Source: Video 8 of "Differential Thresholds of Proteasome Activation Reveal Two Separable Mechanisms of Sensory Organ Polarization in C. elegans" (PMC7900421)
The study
The authors film how the sensory organs of the head and the mouth take shape in the C. elegans embryo, and test the role of RPN-6.1, a proteasome subunit that activates the 26S proteasome.

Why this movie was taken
To compare embryos from control-injected mothers with embryos from mothers injected with rpn-6.1 dsRNA (RNAi; the degree of depletion can vary between embryos). Five embryos are stacked: top, control injection; the four below, RPN-6.1 depletion. Green is PAR-6, an apical polarity marker in sensory organ pores and in the lumen of pharynx and intestine. Magenta is a pmir-124 reporter, mainly in neurons of the amphids (a bilateral pair of head sensory organs) and their dendrites. Arrowheads mark amphid pores or dendrites (white, control; yellow, depletion); white outlines enclose other head sensory pores. Maximum projections of confocal stacks, lima bean to 1.5-fold stage, head at left. Printed clock 00:00 to 01:28 (read as h:min), about 4 min per frame. Scale bar probably 5 µm, as in the companion movies.

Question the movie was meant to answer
Does RPN-6.1 depletion affect the pores and amphid dendrites of the head, and if so which ones and how?

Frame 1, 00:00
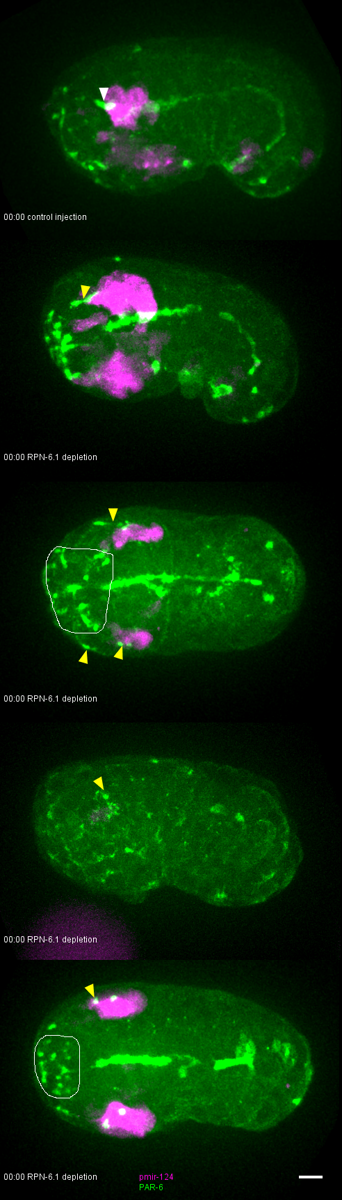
The head of this embryo is about to wire its sensory organs to the outside. Each amphid is a bundle of neurons whose dendrites end, together with sheath and socket glia, at a shared pore. Other work shows that the dendrite tips gather into a PAR-6-rich apical cluster, which attaches to the epidermis migrating toward the nose. The tips are carried forward while the cell bodies lag behind, so the dendrites lengthen (PMC6400498). The experiment asks whether this needs RPN-6.1, which promotes 26S proteasome activity and so protein turnover.

At the start, the control amphid is at an early step: PAR-6 is concentrated at the anterior edge of the pmir-124-positive cell bodies, with no long dendrite yet. The first depleted embryo has a comparable PAR-6 streak leading forward from its neurons, so depletion has not prevented apical polarization there; its gut lumen, however, is interrupted behind the pharynx. In the second, PAR-6 lies in several separate spots near the amphids, possibly a divided cluster. The third has PAR-6 foci scattered through the whole head, no clear midline lumen and barely any pmir-124 signal, suggesting stronger disruption or an earlier stage. In the fourth, paired amphids carry PAR-6 at their front edges, further PAR-6 spots lie ahead of them beside the nose pores, and the pharyngeal lumen stops short of the nose. Viewing angle and stage differ, so these differences are not yet proof of defects.

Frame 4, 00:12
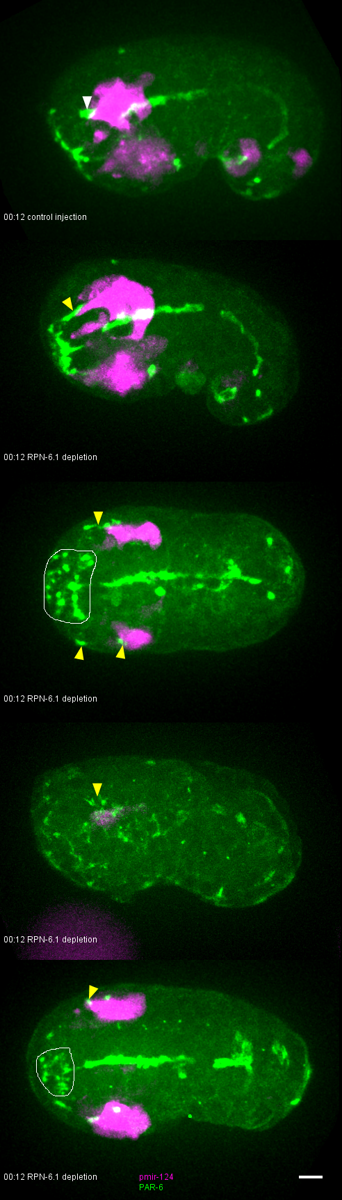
The amphid dendrites have begun to extend in the first depleted embryo. Its neurons draw out into a tapered process, and the PAR-6-rich tip moves steadily toward the nose while the cell bodies stay nearly in place, as expected if the tips are being towed by the epidermis. In the control, the PAR-6 cluster also advances, but partly together with its neurons, so little dendrite has formed.

The second and fourth depleted embryos behave differently. Their other sensory pores draw into a tighter field at the nose, yet the amphids lag. In the second, the PAR-6 patches on one side stay separate, the front one perhaps drifting from the one beside the neurons, which favours a fragmented cluster that transmits pull poorly. In the fourth, PAR-6 stays against the cell bodies. The third gains weak pmir-124 signal beside scattered PAR-6 foci, so neuronal differentiation is under way, though still without a clear midline lumen. Amphids may thus be more sensitive than other pores, but stage differences remain possible.

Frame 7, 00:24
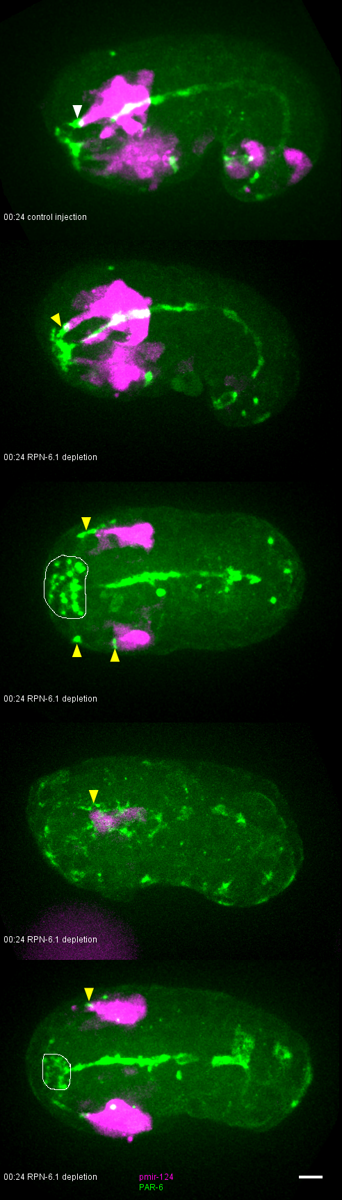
In the fourth depleted embryo, mouth formation and pore convergence continue while the amphids barely move. The pharyngeal lumen extends forward to the shrinking field of sensory pores, but PAR-6 stays against the anterior edge of the amphid neurons and no long dendrite forms. This mismatch within one embryo makes a general delay less likely and suggests weak coupling of the amphid tips to the tissue that should carry them, though later catch-up is possible.

The control now draws a short taper of pmir-124-positive dendrite behind its advancing PAR-6 tip. In the first depleted embryo, a longer dendrite brings its tip close to the nose, and the pharyngeal lumen also advances; depletion there may be mild.

In the second, the two sides begin to differ. On one, the neurons close up on their front PAR-6 patch, so the separate spots become a nearly continuous chain. On the other, the two patches remain about 8 µm apart, which favours persistent fragmentation. In the third, the marked amphid PAR-6 has moved about 4 µm forward since the start and reaches the front edge of its neurons, whose pmir-124 signal grows. Apical material is therefore moving there too, although no continuous lumen is present.

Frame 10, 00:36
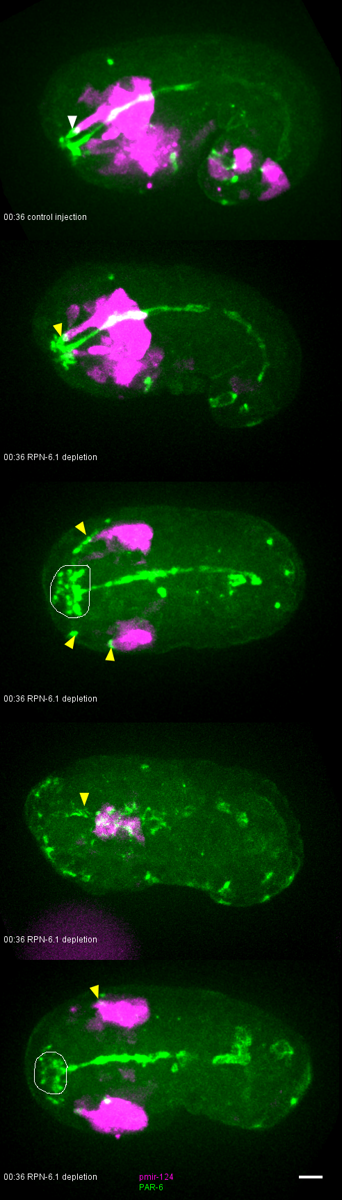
In the second depleted embryo, the mouth assembles while the amphids fail to keep up. Its sensory-pore field narrows and the pharyngeal lumen reaches it, closing the earlier gap, so forward movement of the head tissue is not broadly blocked. Yet on one side, the front PAR-6 patch stays well ahead of the patch on the neurons. On the other, PAR-6 stretches into a streak toward the nose, followed by only a short pmir-124-positive taper. Probably part of the apical cluster is pulled forward while dendrite tips are left behind.

In the fourth, one amphid's weakening PAR-6 focus slips about 1 µm backward with its neurons, and the other shows only a short taper, strengthening the case for weak coupling over simple delay. The control and first depleted embryo carry their tips farther into the nose on clear dendrites.

In the third, the marked amphid PAR-6 pulls clear of its neurons: it advances about 2 µm and now lies a few micrometres ahead of them, with no pmir-124-positive process behind it. More PAR-6 gathers into a branched patch that overlaps the neurons in projection and points down the midline, probably the start of its pharyngeal lumen. Other foci begin to collect along the front of the head, so pore movement has begun there as well.

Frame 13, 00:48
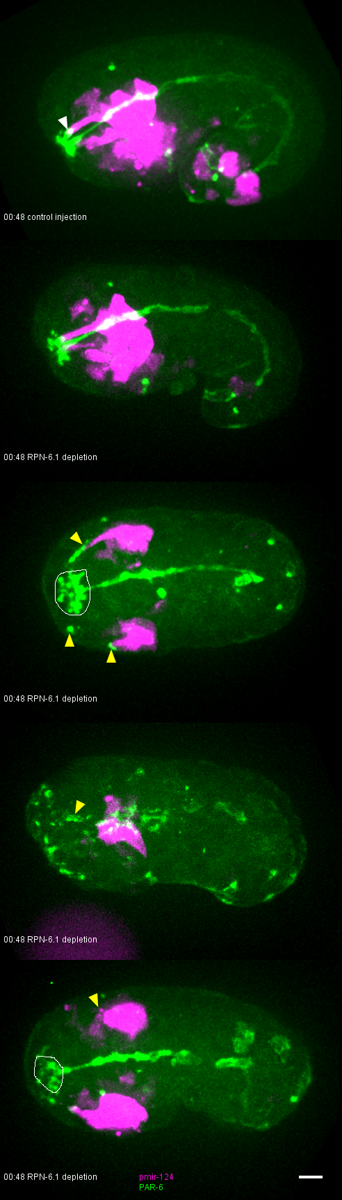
The amphid tips of the control and first depleted embryo are joining the pores at the nose, while in the more affected embryos the pores converge without them. In the control, a long pmir-124-positive dendrite now ends at a compacting PAR-6 cluster. The first depleted embryo's tip merges with the nose pores, consistent with weak depletion.

In the second, sensory pores pack more tightly, and one amphid draws a longer pmir-124-positive taper into the rear of its PAR-6 streak, so that side is partly coupled rather than fully left behind. On the other side, the front patch inches toward the pore field while the rear one stays with its neurons. Their gap widens from about 8.4 to 9.8 µm, probably because only the detached part is carried.

The fourth's pore field also shrinks, yet one amphid remains rounded with almost no PAR-6 focus; the other advances its short taper by about 1 µm. In the third, the marked amphid PAR-6 keeps moving and is now about 5 µm ahead of its neurons, still without a dendrite. Behind it, PAR-6 condenses into a thick, irregular midline streak, so a pharyngeal lumen is forming late and incompletely.

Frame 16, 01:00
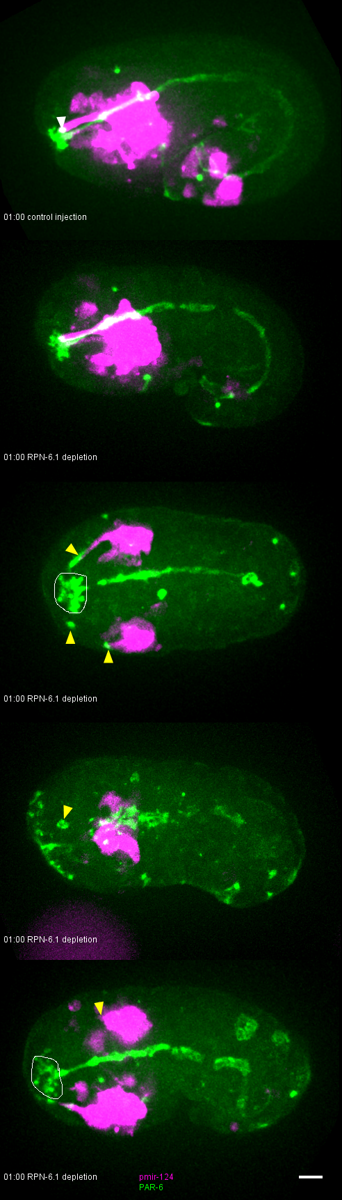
The control head is now finishing its amphid wiring: the sensory pores pack into a compact PAR-6 cluster at the nose, with the long dendrites ending at it. The first depleted embryo wires its amphid equally well, but its gut does not match: a second break opens in the PAR-6-lined lumen behind the pharynx, where the control lumen runs on without interruption. Depletion there is mild rather than absent, and it strikes another tube-forming organ.

In the second, the two amphids diverge further. On one side, the pmir-124-positive dendrite lengthens into its PAR-6 streak, which shortens beside the pore field, as if the late dendrite tips were catching up. On the other side, the two patches stay split with no dendrite between them, though their gap no longer widens. The thin PAR-6 link between pharyngeal lumen and pores fades to background, so the connection either came apart or became too faint to see.

In the third, the broken PAR-6 strand resolves into an isolated focus about 6 µm ahead of the neurons, probably apical material detached from the dendrites. Its other foci gather into a row along the front of the head, so pores do move there, late. In the fourth, one dendrite extends another 2 µm and nears the edge of the pore field, while the other amphid stays rounded and sits slightly farther back. The pore field itself changes little.

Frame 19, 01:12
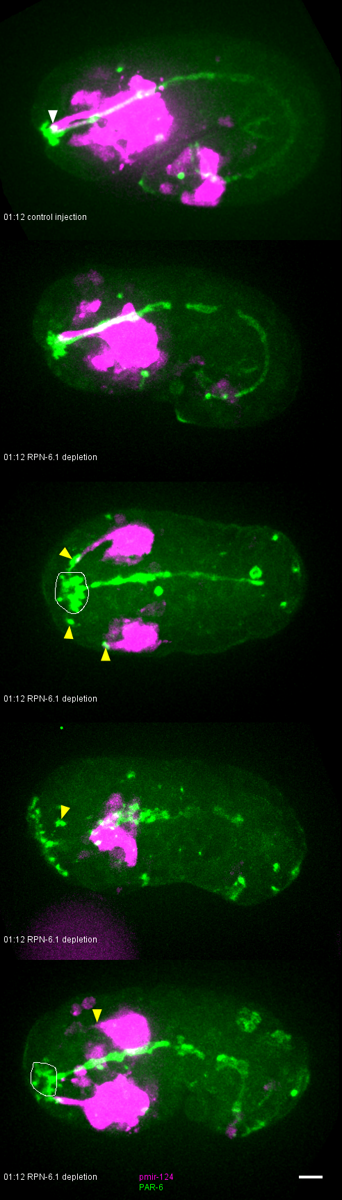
The late-coupled amphids in the second and fourth depleted embryos now reach the edge of the nose pores, while their partners stay behind, so the defect is split within single heads. In the second, one dendrite thins and lengthens as its PAR-6 streak shortens to a small focus beside the pore field. This supports delayed catch-up by tips that kept some attachment. On its other side, the two PAR-6 patches hold their spacing with no dendrite between them, so the split appears stable. Its pharyngeal lumen regains a thin PAR-6 link to the pores.

In the fourth, one pmir-124-positive dendrite ends at the edge of the pore field. A smaller neuron nearer the midline also sends a fine process toward the pores, so neurite formation is not blocked in this head. The opposite amphid is drawn to a blunt point facing the nose but has hardly any PAR-6 focus. The whole embryo is turning, so small shifts between its two sides are less certain.

In the third, more pores line the front of the head, and the isolated amphid focus approaches them with no dendrite behind it. The control and first depleted embryo hold their finished amphid layout, although the first depleted embryo's second lumen break has widened. The untethered amphids therefore probably lack anchorage, not just time.

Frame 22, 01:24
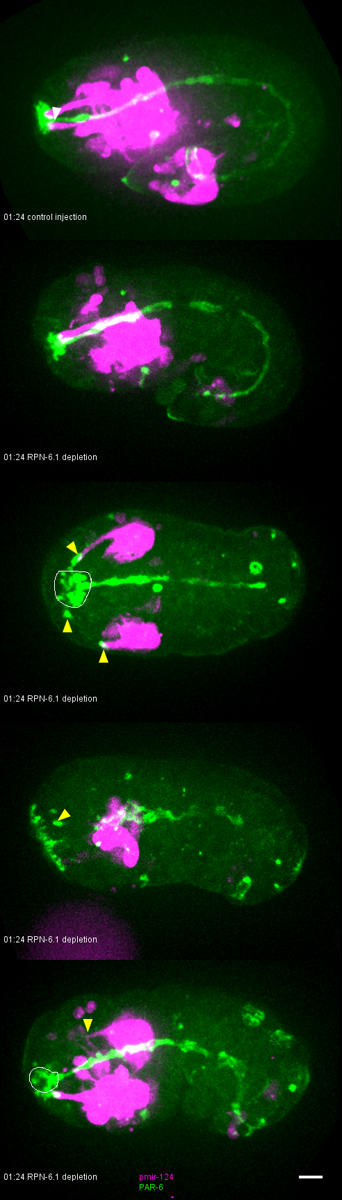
The untethered amphid of the fourth depleted embryo now puts out a thin pmir-124-positive process toward the nose. It stops roughly 10 µm short of the pores and has no clear PAR-6 focus at its tip. A companion film shows a similar outcome in the wild type: after laser removal of one amphid pore, that side makes only a short dendrite while its partner reaches the nose. These neurons can evidently still form a process, but probably without the organized apical tip that normally couples dendrites to the moving epidermis. The same head's pore field becomes smaller and rounder, partly perhaps because the embryo is turning, and its other dendrite stays at the pore edge. More neurons beside the pharynx also show reporter signal.

In the second embryo, the late dendrite keeps its place beside the pores, and the split PAR-6 patches on the other side stay apart, as expected if the rear tips have lost their link to the advancing part. The third keeps its isolated focus near the row of nose pores; on its ventral side a faint pmir-124-positive strand now leads from the neurons to that row, so some neurites there do reach the front.

The control's paired dendrites now separate visibly from the pharyngeal lumen, probably because the head has rolled; they still converge at the nose. The first depleted embryo keeps its amphid layout, and a newly bright neuron beside it extends a fine process toward the nose.

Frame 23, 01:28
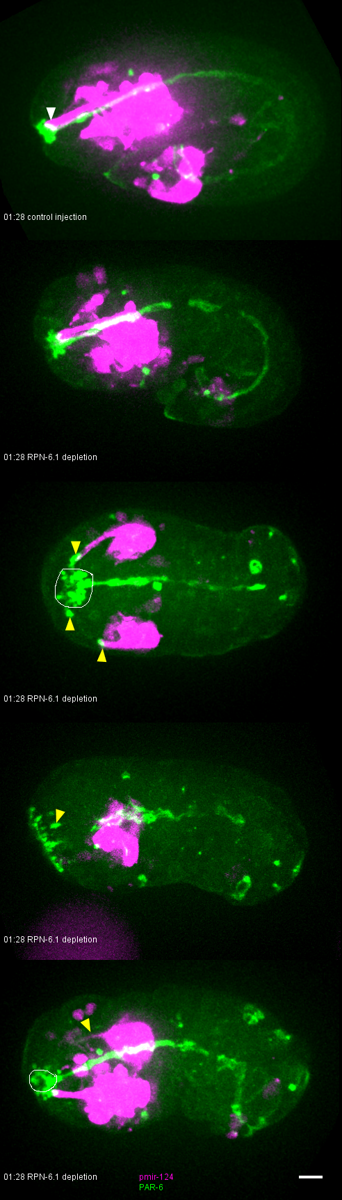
The amphids end the movie as they were sorted earlier: those whose tips stayed coupled reach the nose, and those that lost coupling do not catch up. In the second depleted embryo, the split PAR-6 patches keep their spacing with no dendrite joining them, while the late dendrite on the other side holds its place by the pores. In the fourth, the thin process gains no clear length or PAR-6 tip, although the pore field beside it tightens slightly. In the third, the isolated focus lies slightly nearer the row of nose pores. Over the movie it has travelled about 11 µm forward while its neurons stayed almost in place, and no bright dendrite bridges the 7 µm between them.

The control's dendrites line up with the pharyngeal lumen again, which supports head rolling, perhaps from the first muscle twitches known near this stage. The first depleted embryo is unchanged, with its gut lumen still broken.

Overall, RPN-6.1 loss uncouples amphid PAR-6 from the dendrites or leaves both behind, while the other pores still gather at the front of the head, late and less tightly in the third embryo. Weak anchorage of the tips is one explanation; weaker pull from the surrounding tissue is another. The proteasome targets remain unknown.

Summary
Amphid neurons build dendrites by attaching their tips, through a PAR-6-rich apical cluster, to tissue moving toward the nose. Other work indicates that epidermis carries the tips while cell bodies lag, stretching the dendrites (PMC6400498). In the control, PAR-6 lies at the neurons' front edge at 00:00, advances on a short dendrite by 00:24 and joins the nose pores on a long dendrite by 00:48. The first depleted embryo's amphid matches this, but its gut lumen is interrupted from the start and gains a second break by 01:00. In the second, pores converge and the pharyngeal lumen advances, but one amphid's PAR-6 stays split from 00:00 to 01:28, its gap growing from about 7.5 to 10 µm, without a joining dendrite; its partner reaches the pore edge late, by 01:12. In the fourth, pores tighten by 00:24 while both amphids lag. One dendrite reaches the pores by 01:12; the other amphid slips back, then makes only a thin, short process by 01:24. In the third, the amphid PAR-6 moves about 11 µm forward while its neurons stay, with no bright dendrite between. Its other pores gather late along the front of the head, and its lumen is irregular.

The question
The movie largely answers it. RPN-6.1 depletion can disrupt the amphids in graded ways: PAR-6 splits, leaves its neurons behind or stays with them, and dendrites form late, short or not at all. Other head pores appear less sensitive, because they converge in the second and fourth embryos (00:24 to 00:48) before or without the amphids. Even in the third they reach the front of the head by 01:28, though less compactly; that embryo may be more strongly depleted or younger. Frames 00:48, 01:12 and 01:28 show the contrast best. One control, variable depletion and differing stages and views limit certainty. Weak anchorage is an inference; no attachment molecule, force or proteasome activity is shown. A companion film shows that depletion also stops cells at the front of the head from becoming bottle-shaped, so weaker pull from that tissue is an alternative.

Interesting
First, amphids in one head differ: in the second and fourth embryos, one dendrite reaches the pores while its partner fails. A few embryos lacking DYF-7, a dendrite-anchoring matrix protein, also fail on one side only (PMC6400498), so coupling may have a threshold that each side crosses independently. The asymmetry is fairly certain, the threshold a guess. Scoring both sides across many embryos with graded RNAi would test it.

Second, amphid PAR-6 can travel without its dendrite: a front patch in the second embryo and the marked focus in the third both near the pores alone. It may belong to glia or epidermis, or be torn from dendrite tips. The separation is clear, its identity unknown. Glial and epidermal markers with DYF-7 could distinguish these.

Third, the fourth embryo's lagging amphid extends a thin process by 01:24 without a clear PAR-6 tip. A similar short dendrite forms in the wild type after laser removal of the pore, in a companion film. This could be active outgrowth or a remnant of weak towing. I am moderately sure of the process, less of the missing PAR-6, because the turning embryo may hide a faint focus. Single-neuron labels, actin imaging and mosaic rescue would help.

